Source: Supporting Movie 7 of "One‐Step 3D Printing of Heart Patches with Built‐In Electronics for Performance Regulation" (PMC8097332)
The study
The authors 3D print cardiac patches from three inks: heart muscle cells in a hydrogel made from decellularized pig omentum, a conducting graphite-PDMS paste for electrodes, and insulating PDMS. They test the materials, the cells and the electrodes. Most patches use neonatal rat heart cells; some use cardiomyocytes derived from induced pluripotent stem cells (iPSCs).

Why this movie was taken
The text cites Movies 5-7 for the iPSC-derived cells in the hydrogel, so this is most likely such a patch. The file has no descriptive caption, so the cell type and the assay are inferred. The green signal is most likely fluo-4, a dye that brightens when calcium inside cells rises, seen by inverted fluorescence microscopy. The methods give 100 frames per second for calcium movies; the playback rate of this file is not stated. There is one panel and no clock. The white scale bar has no stated length. Patch age and whether any electrical stimulation was applied are not given.

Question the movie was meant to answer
Does the fluorescence of the cells in the printed patch change over time, and if so, where and with what timing?

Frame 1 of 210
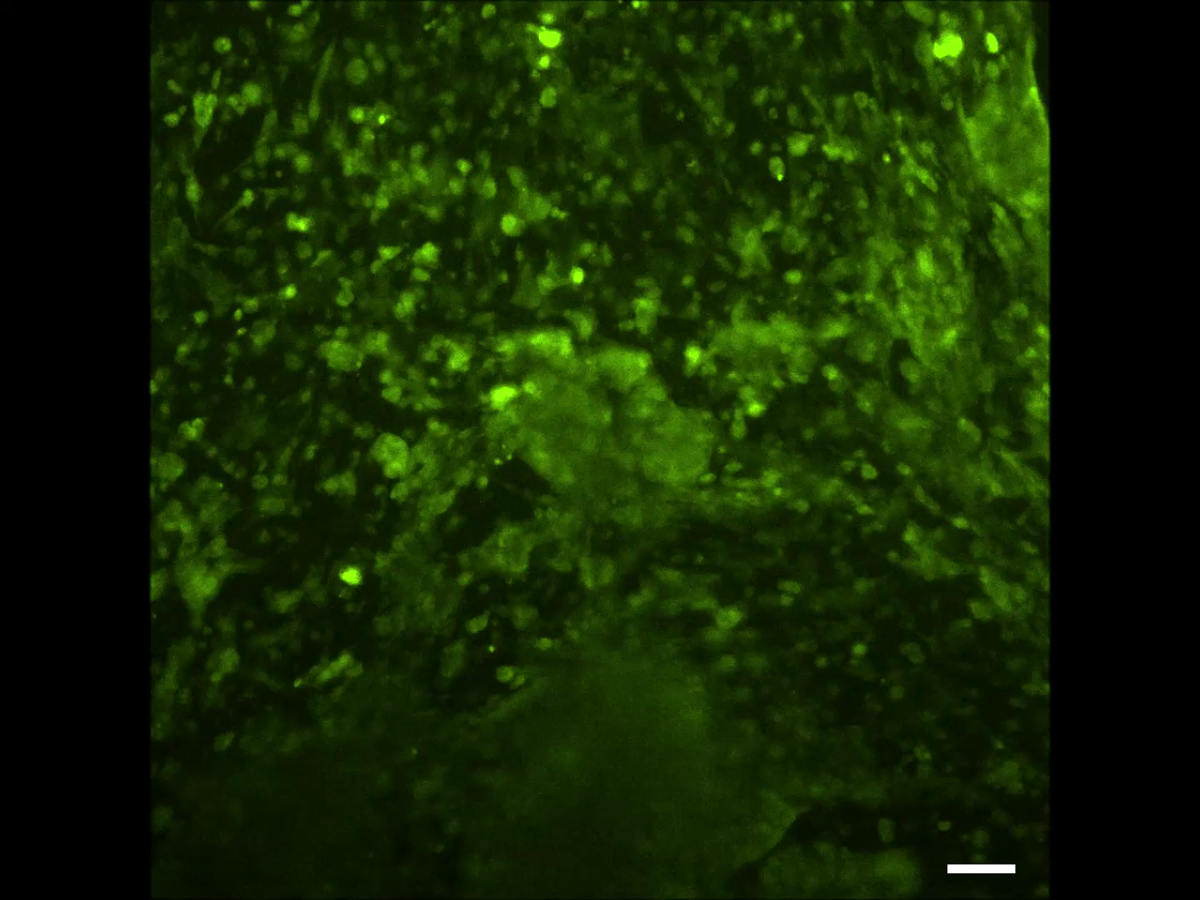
The patch is probably a young heart tissue in the making: iPSC-derived cardiomyocytes, and perhaps some non-muscle cells, held in a hydrogel of decellularized omentum. In a working cardiomyocyte, an action potential opens L-type calcium channels, the entering calcium releases more from the sarcoplasmic reticulum, and the rise drives contraction until SERCA and the sodium-calcium exchanger clear it. Gap junctions pass the excitation on, so joined cells fire nearly together while isolated cells keep their own rhythm or stay silent. If the dye is fluo-4, the movie tests which cells produce such transients and whether they share timing.

The cells here are unevenly assembled. Many remain small, rounded and separated by dark gel; others have spread into spindles, and some have packed into dense clusters, including a large lobed one mid-field and an aligned, strand-like region beside it, where coupling is most plausible. A broad, dim mass probably lies out of focus deeper in the gel. Nearly all the cells hold some dye, so brightness also reflects loading and thickness. The few intensely bright, rounded cells may be calcium-overloaded or dying. One frame cannot separate rest from the peak of a transient, so this is only the reference.

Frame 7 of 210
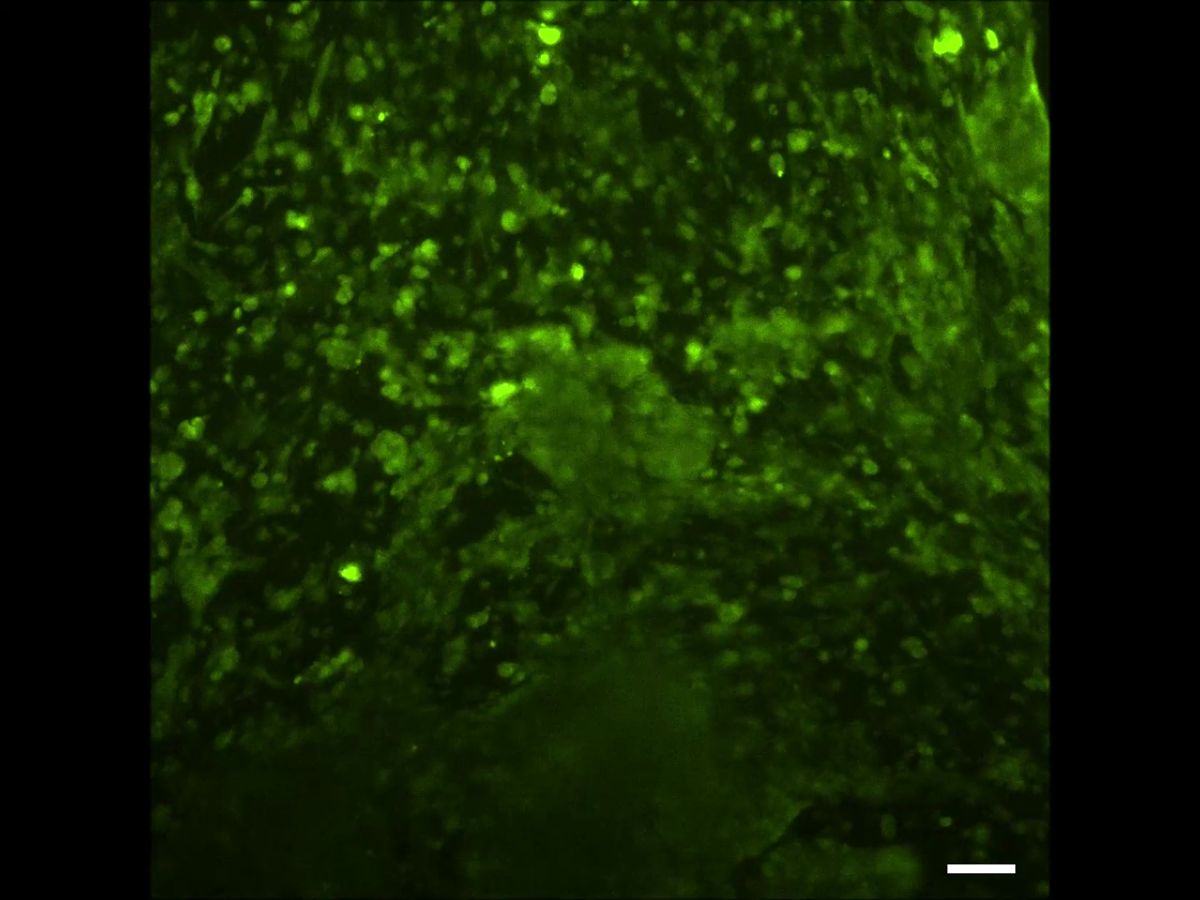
The dense, joined tissue is probably coming down from a calcium transient that was already under way at the first frame. Signal falls gradually in the lobed cluster, the neighbouring strand-like region and the broad dim mass. Many scattered rounded cells change less, and the brightest hardly at all, which fits weak calcium cycling, though saturation could hide a drop. If this is fluo-4, the fall would reflect SERCA pumping calcium back into the sarcoplasmic reticulum while the exchanger expels the rest. With no visible front crossing the tissue, the packed regions seem to decline nearly together, as coupled cells would, but only the falling phase is seen.

The tissue also moves: central and upper cells shift slightly while those at one side stay nearly still, so the gel is deforming rather than the whole field simply drifting. This fits mechanical work by cardiomyocytes, which may drag passive cells along. Focus change from that motion, or bleaching, could contribute to the dimming; a renewed rise would argue against bleaching.

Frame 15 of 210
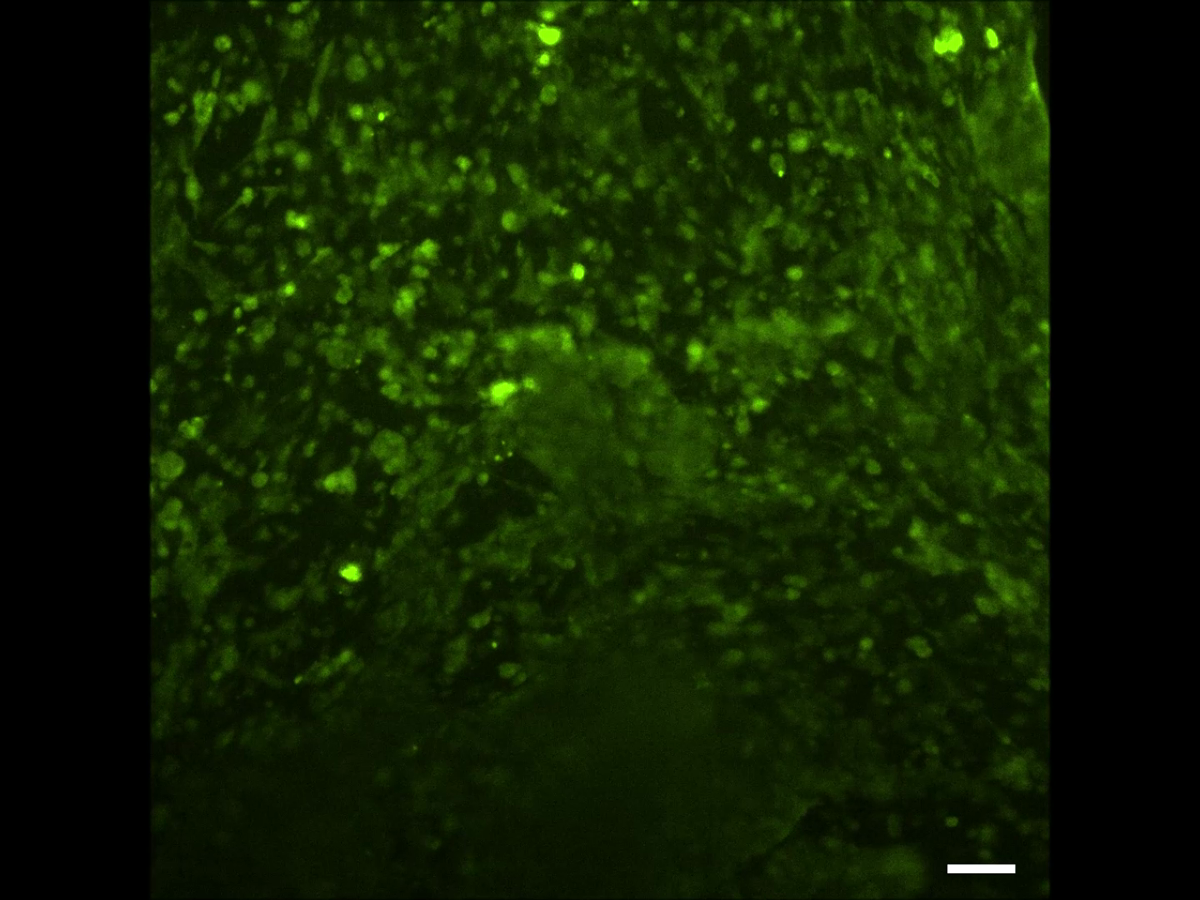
The joined tissue is still in the falling phase of the same transient, probably with cytosolic calcium approaching its diastolic level. The lobed cluster, the dense tissue at the patch margin and the deep, broad mass all keep dimming smoothly together, with no front crossing them. The cluster now barely stands out from its surroundings, except for a brighter rim, which has dimmed too and so probably just holds more dye or more cells.

One group breaks step: a small clump below the strand-like region brightens abruptly at frame 13, while everything around it falls. It probably fires on its own, from local pacemaker-like cells, and its neighbours do not follow.

Many moderately bright, scattered rounded cells hold nearly steady. Because these are not the saturated ones, their steadiness weakens uniform bleaching and supports calcium removal specific to the packed tissue.

Cells beside the deep mass and on the flank side move away from the mass, most strongly next to it, while those on the opposite side move far less. This is probably relaxation: as calcium leaves troponin, cross-bridges detach and the gel the mass had pulled in recoils. Defocus may add to the dimming.

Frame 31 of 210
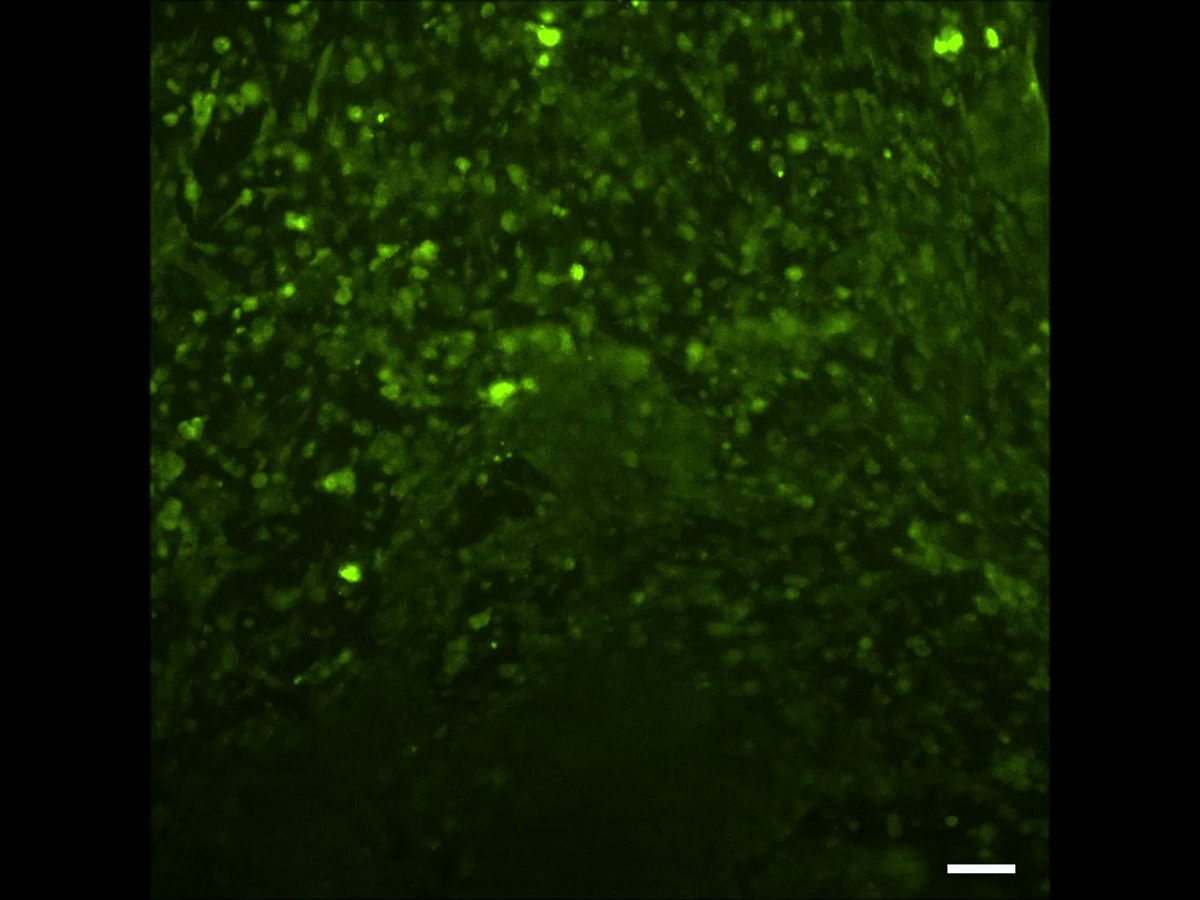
The joined tissue is still in the slow tail of the same calcium decline, probably nearing its diastolic level. The lobed cluster, the dense margin tissue and the deep mass keep dimming together, without a new upstroke or front. The deep mass has almost vanished, so single cells near its edge now stand out.

The clump below the strand completes its private transient meanwhile, peaking near frame 20 and then fading. As it peaks, cells across much of the patch shift slightly in its direction and return by the end of the interval. The clump, or contractile tissue beyond it and out of view, is therefore probably working muscle. Since the cells end close to where they began, defocus explains little of the later dimming. In other work, iPSC-derived cardiomyocytes often clear calcium slowly because their sarcoplasmic reticulum is immature, which may apply to the long tail here.

The contrast I drew between packed and scattered cells was too sharp: some rounded cells or small clumps left of the lobed cluster also fade, while close neighbours hold steady. The faders are probably cardiomyocytes sharing the beat, and the steady ones non-muscle or quiescent cells. Bleaching remains possible until the joined tissue rises again.

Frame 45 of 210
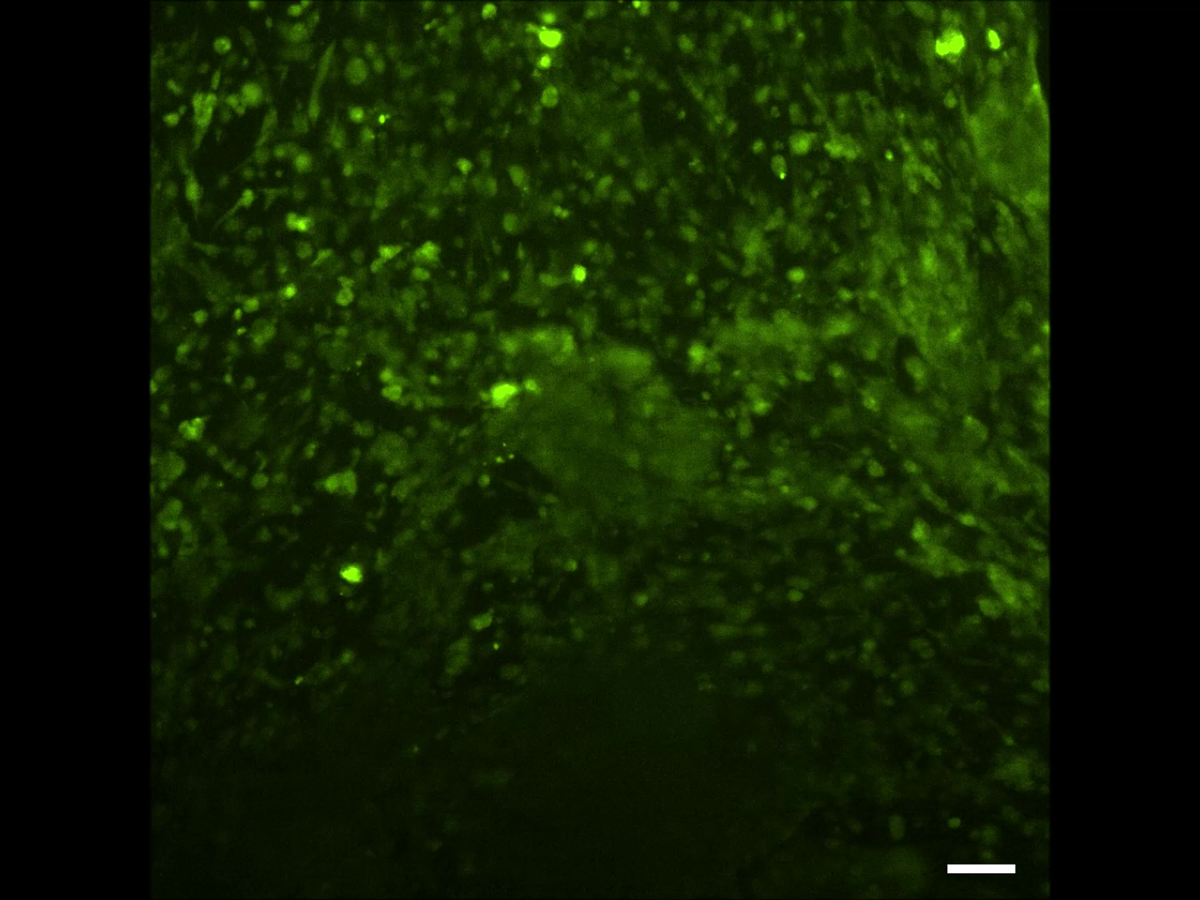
The joined tissue has fired again, and the first cells to fire are the clump below the strand. The clump brightens at frame 37, 24 frames after its previous onset. The lower end of the strand-like flank follows by 39 to 40, and the strand core and dense margin tissue rise steeply at 41 to 43. The lobed cluster responds at 44 to 45, nearer lobes first, while the deep mass is still dark. This order fits excitation leaving the clump and spreading along the flank and then to the cluster through gap junctions, with L-type entry triggering sarcoplasmic reticulum release in each region. At frame 13 the clump fired alone, probably because the flank was still refractory. Separate pacemakers with offset timing remain possible, and whether the trigger is spontaneous or paced is unknown.

The renewed rise rules out bleaching as the main cause of the earlier dimming, and the fast rise after a slow fall is typical of cardiomyocytes. My impression that the packed regions act nearly together holds only loosely, since their onsets are staggered. Many scattered cells far from the flank stay steady.

Cells shift slightly toward the clump side again, as they did in its earlier solitary beat, so the clump or tissue beyond it is probably contracting first.

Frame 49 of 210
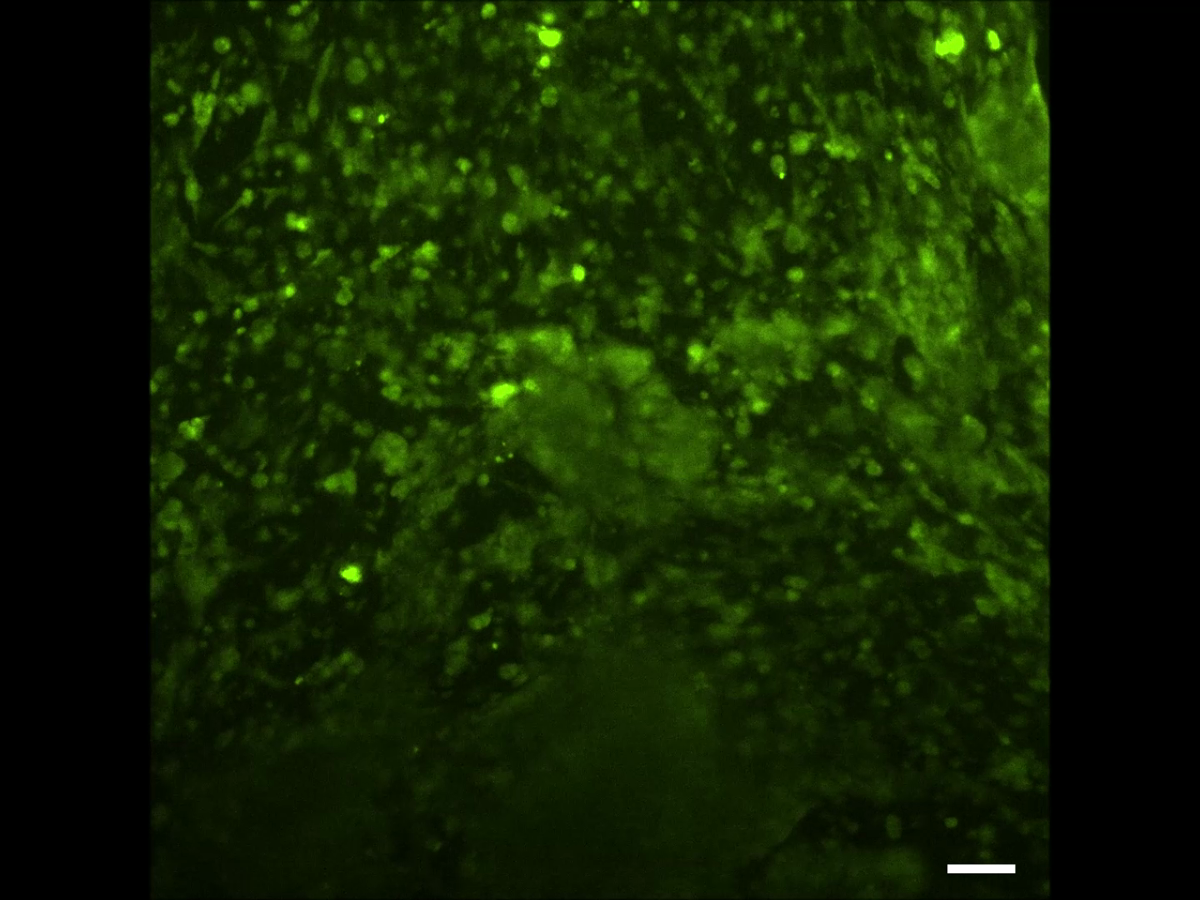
The calcium transient is now recruiting most of the joined tissue, with regions further from the flank firing later. The strand-like flank and dense margin tissue have passed their steep jump but keep climbing more slowly, so calcium entry and release there still outpace removal. The lobed cluster climbs until its lobes stand out again. The deep mass begins to respond at frame 46 and is clearly brighter by 47 to 49. Clumps beyond the cluster rise over the same frames, a patch of cells above it follows at about 46 to 47, and cells near the opposite side start at 48 to 49. This order strengthens the case for excitation spreading through gap junctions, although offset pacemakers could mimic it, particularly for the deep mass, which starts almost with the cluster.

My earlier note called many distant cells steady too soon: some were simply late to fire. Others still do not change, so active and quiet cells remain mixed. Cells near the deep mass begin to shift toward it, but most barely move, consistent with contraction lagging behind the calcium rise.

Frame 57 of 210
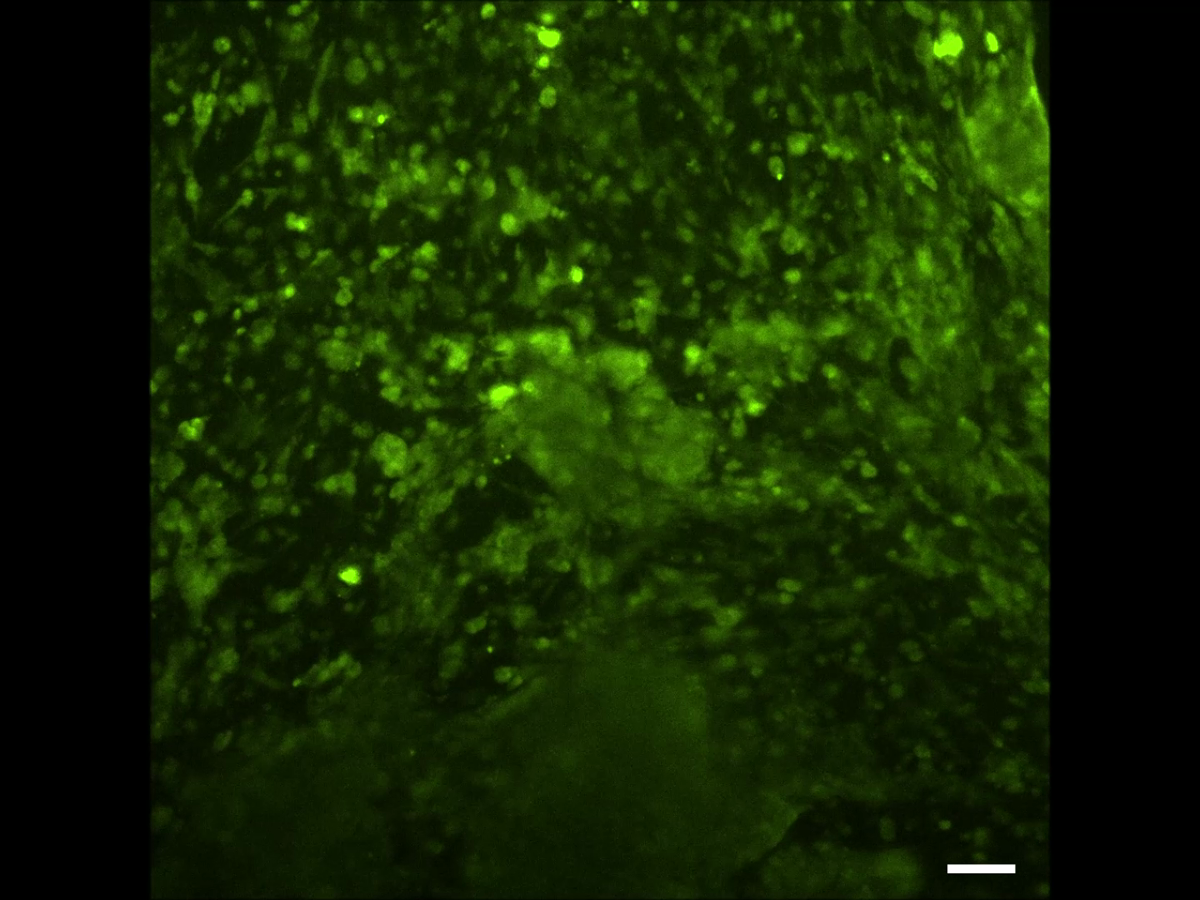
The calcium transient builds toward its peak across the joined tissue, while the strand-like flank begins to recover. The lobed cluster and deep mass keep brightening throughout, and the cells near the opposite side, which had only just started, fill in strongly. The strand peaks near frame 53 and then dims, probably as SERCA and the exchanger begin to outpace calcium release, while the margin tissue peaks at about 56. First to rise and first to fall is what a spreading excitation predicts, but a briefer transient in the strand cells would look the same, and staggered pacemakers are still not excluded.

Contraction is now obvious, and the deep mass is its centre. Cells on the flank side, cells below the cluster and the mass's own margin all move toward the mass, furthest next to it, while cells on the opposite upper side barely move. This reverses the earlier recoil and trails the calcium upstroke, as expected when calcium binds troponin and cross-bridges develop force. The mass is thus probably thick working muscle that drags the gel and its passive cells along.

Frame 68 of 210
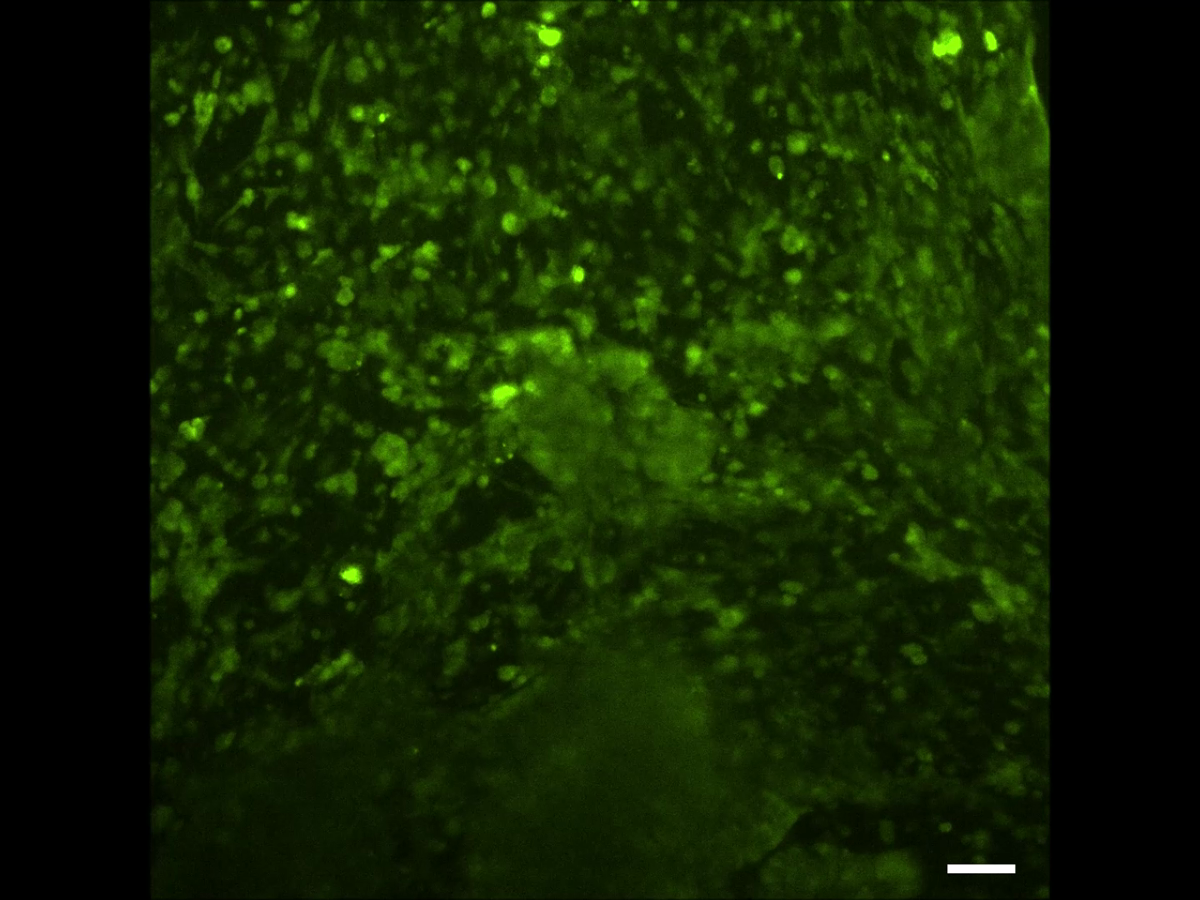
The first tissue to fire is now clearly recovering, while the clump that led this beat fires a second time on its own. The strand-like flank and dense margin tissue dim steadily, probably as SERCA and the exchanger outpace calcium release. The lobed cluster peaks only at about frames 62 to 64 and then starts to dim, and the deep mass peaks at about 65. Recovery therefore roughly follows the order of activation, although the strand also has the shorter rise, about 12 frames against 18 or more in the cluster and mass.

The clump below the strand brightens abruptly at frame 61, 24 frames after its last onset, and stays bright while the neighbouring flank dims. Its beats at 13, 37 and 61 are evenly spaced, so it probably has its own pacemaker running about twice as often as the flank. The flank does not answer this beat, probably because it is still refractory some 20 frames after firing.

The pull toward the deep mass is greatest at about frames 62 to 63 and starts to ease by 68, while the mass is still bright. Most of the gel's movement therefore follows the mass's contraction.

